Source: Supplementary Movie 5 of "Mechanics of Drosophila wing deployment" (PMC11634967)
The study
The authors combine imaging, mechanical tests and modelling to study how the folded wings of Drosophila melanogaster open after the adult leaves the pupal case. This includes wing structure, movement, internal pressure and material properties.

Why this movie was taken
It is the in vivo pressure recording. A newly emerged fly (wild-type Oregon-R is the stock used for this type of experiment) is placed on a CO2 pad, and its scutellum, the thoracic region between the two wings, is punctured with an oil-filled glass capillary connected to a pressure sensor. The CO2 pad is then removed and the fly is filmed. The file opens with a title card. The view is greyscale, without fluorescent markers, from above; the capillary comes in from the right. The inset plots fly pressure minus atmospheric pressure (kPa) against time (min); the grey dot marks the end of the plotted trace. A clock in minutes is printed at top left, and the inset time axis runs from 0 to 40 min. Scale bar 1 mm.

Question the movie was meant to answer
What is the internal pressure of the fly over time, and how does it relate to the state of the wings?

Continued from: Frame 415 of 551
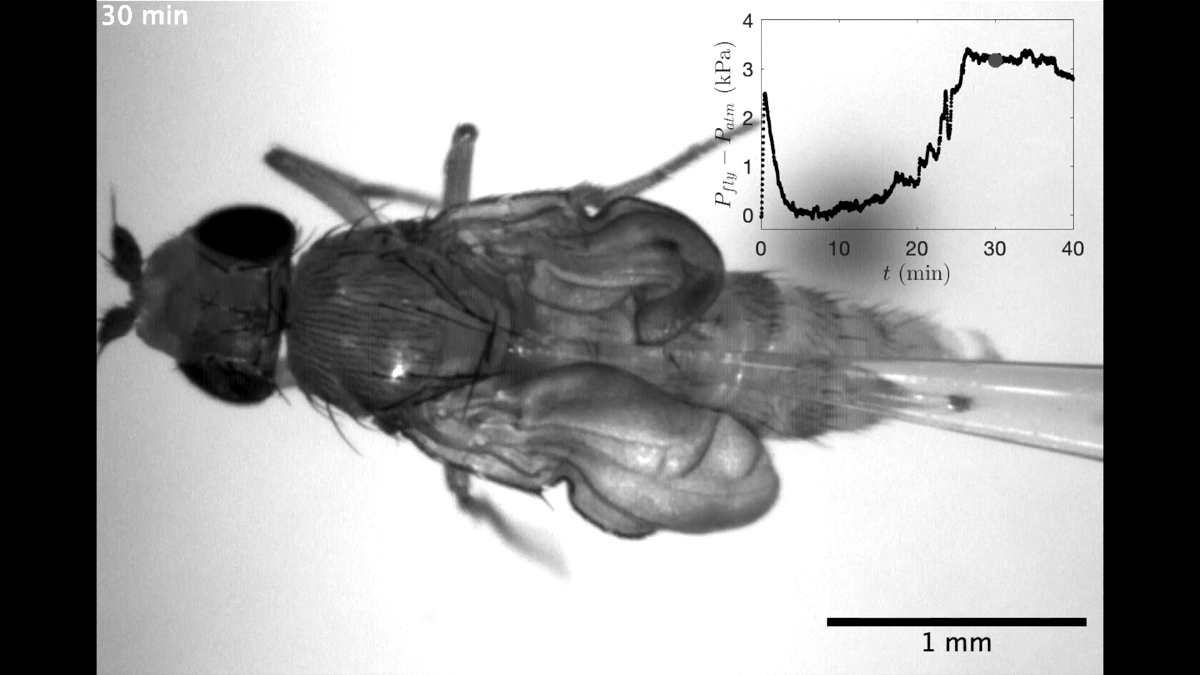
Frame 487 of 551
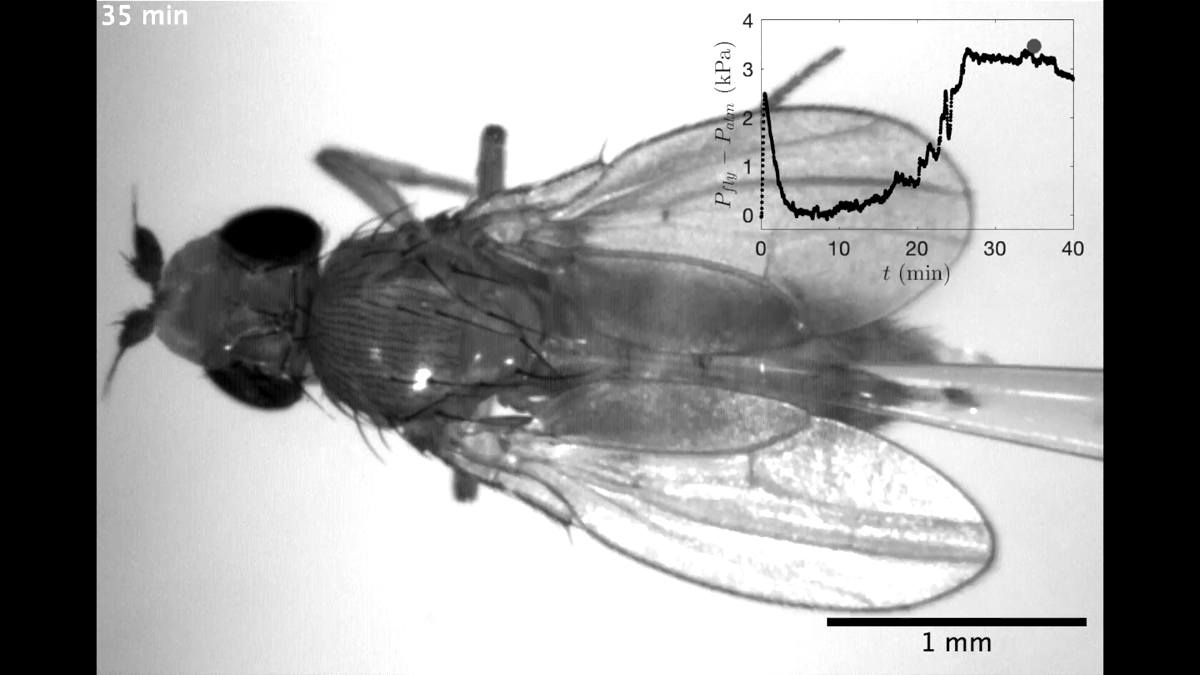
The fly carries its wings from folded to broad blades on a nearly constant haemolymph pressure of about 3.2–3.4 kPa, so the last folds need time under load rather than a further large pressure rise. The leading wing loses its pleats between 30 and 32 min. Its partner still has a curled tip at 31 min, after its base has smoothed, but has opened by 32 min; here the distal folds yield last. This rapid catch-up shows that the lag did not come from a lasting block in its supply.

Both wings keep extending after the pleats are gone. From 32 to 35 min the leading wing's tip advances by another 0.3 mm and its partner's by about 0.4 mm, while the margins round out. Some of this is probably the blades straightening from a downward curve, because in a side view of a tethered fly from the same study the wings first arch down over the abdomen and flatten about a minute later; tissue stretching would add to it. One blade also swings outward at its hinge. By 35 min the wings are about 2 mm long, with the longitudinal veins and posterior crossvein clearly laid out. The darker lobes behind the fifth vein lie over the abdomen or are tilted.

The thorax reshapes as well: the scutellar bristles, still crossed at 31 min, have spread apart by 32 min as the scutellum rounds out. Pressure persists after opening, perhaps holding the soft blades flat before their cuticle stiffens; stiffening and bonding are not visible.

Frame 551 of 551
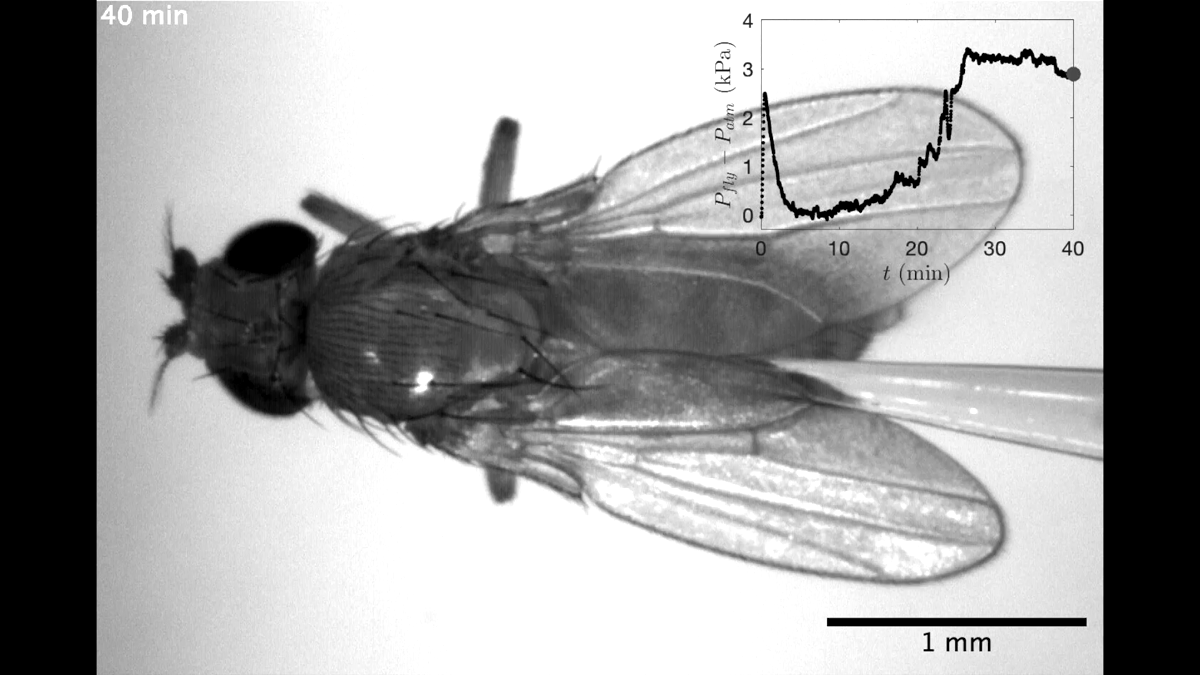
The fly is now easing its body pressure while both wings stay open. The plotted trace slips from about 3.2 to 2.8 kPa after 37 min; the marker, which runs about a minute late and scatters more, falls from 3.2 to 2.9 kPa only between 39 and 40 min. That is still nearly nine-tenths of the plateau. Neither wing visibly shrinks or refolds, but so small a drop cannot show whether the blades are self-supporting, stiffened or bonded. The wing that lagged gains about another 0.2 mm in projected length, most of it by 36 min, while its partner barely changes. This suggests the blade finishing its straightening or levelling at its hinge rather than new growth.

The head shows the clearest change: the pale, soft bulge in front of the eyes shrinks between 37 and 40 min, drawing the antennae back by roughly 0.1 mm. The soft face, perhaps with the ptilinum behind it, is probably retracting through muscle pull and lower pressure, though a head tilt contributes. The abdomen's visible length also falls by nearly 0.3 mm after 38 min. In an undisturbed tethered fly from the same study, the bulging face likewise collapses and the abdomen shortens once the wings are flat, so this fly is probably ending its expansion programme. Shortening alone should raise pressure, so downward curling, muscle relaxation elsewhere, lost gut air or a leak may account for the fall.

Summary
A newly emerged fly opens its wings hydraulically. From other work, air swallowing and abdominal muscle contraction raise haemolymph pressure, which loads the soft, folded wing cuticle. Here the first filmed state, at 5 min, is two pleated pads at near-atmospheric pressure, after an earlier spike to about 2.5 kPa that probably came from inserting the capillary. Pressure drifts to about 0.35 kPa by 16 min while legs and abdomen move in bouts. It then climbs in steps to 2.9 kPa at 27 min, and the trace shows a brief peak near 2.5 kPa with a quick fall that suggests muscular squeezing and relaxing. The pads rotate at their hinges but keep their pleats. At 28 min, near 3.3 kPa, the abdomen lengthens by about 0.7 mm after a shorter trial at 26 min, the soft face projects again, and the wings begin to enlarge. One wing leads; both have lost their main pleats by 32 min and extend a further 0.3–0.5 mm until 35–36 min, to about 2 mm. Pressure eases to 2.8–2.9 kPa by 40 min without visible refolding, as the face flattens and the abdomen shortens.

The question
The fly's gauge pressure starts near zero, rises irregularly, plateaus near 3.2–3.4 kPa and ends near 2.8–2.9 kPa. Folded wings accompany low and rising pressure, up to 27 min, opening occurs on the plateau (frames 390–487), and pressure remains high after flattening (frame 551). The movie answers the order clearly for this fly, with one limit: the moving marker runs about a minute behind the plotted trace, so opening starts either as the plateau is reached or up to about two minutes later. It answers the causal relation only partly: pressure rises before opening, as a hydraulic drive requires, but nothing was manipulated, so cuticle softening could also set the moment. The sensor reads the thorax, not the wing interior; in a beetle, abdominal and thoracic pressures can differ during some movements (PMC6465363). Puncture may also have altered the pressure. The film shows one still per minute, so faster movements are not resolved.

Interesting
First, 2.1–2.9 kPa at 25–27 min left the pleats intact, whereas the wings opened within a few minutes at about 3.3 kPa. Folds may need a higher threshold, longer loading or softer cuticle. The sequence is clear, its cause uncertain. Imposing pressure steps of different height and duration through the capillary, at different ages, would separate these.

Second, the wings opened out of step despite a shared supply, and the lagging tip yielded last, whereas an undisturbed tethered fly from the same study opened both nearly together. Local fold or flow resistance is plausible, with moderate confidence; handling damage or contact with the body could also contribute. Tracer in the haemolymph and repeated flies would test this.

Third, the soft front of the head does not follow body pressure. It projects about 0.3 mm ahead of the eye at near-zero pressure, flattens briefly at 17 min and again to about 0.2 mm at 23–27 min while pressure climbs, re-extends at 28–37 min on the plateau, and flattens by 40 min at only slightly lower pressure. Head muscles may therefore hold the ptilinum or face in or release it independently of body pressure, with moderate confidence because head tilt adds to the change. Side-view imaging with head muscle silencing and pressure recording would help.

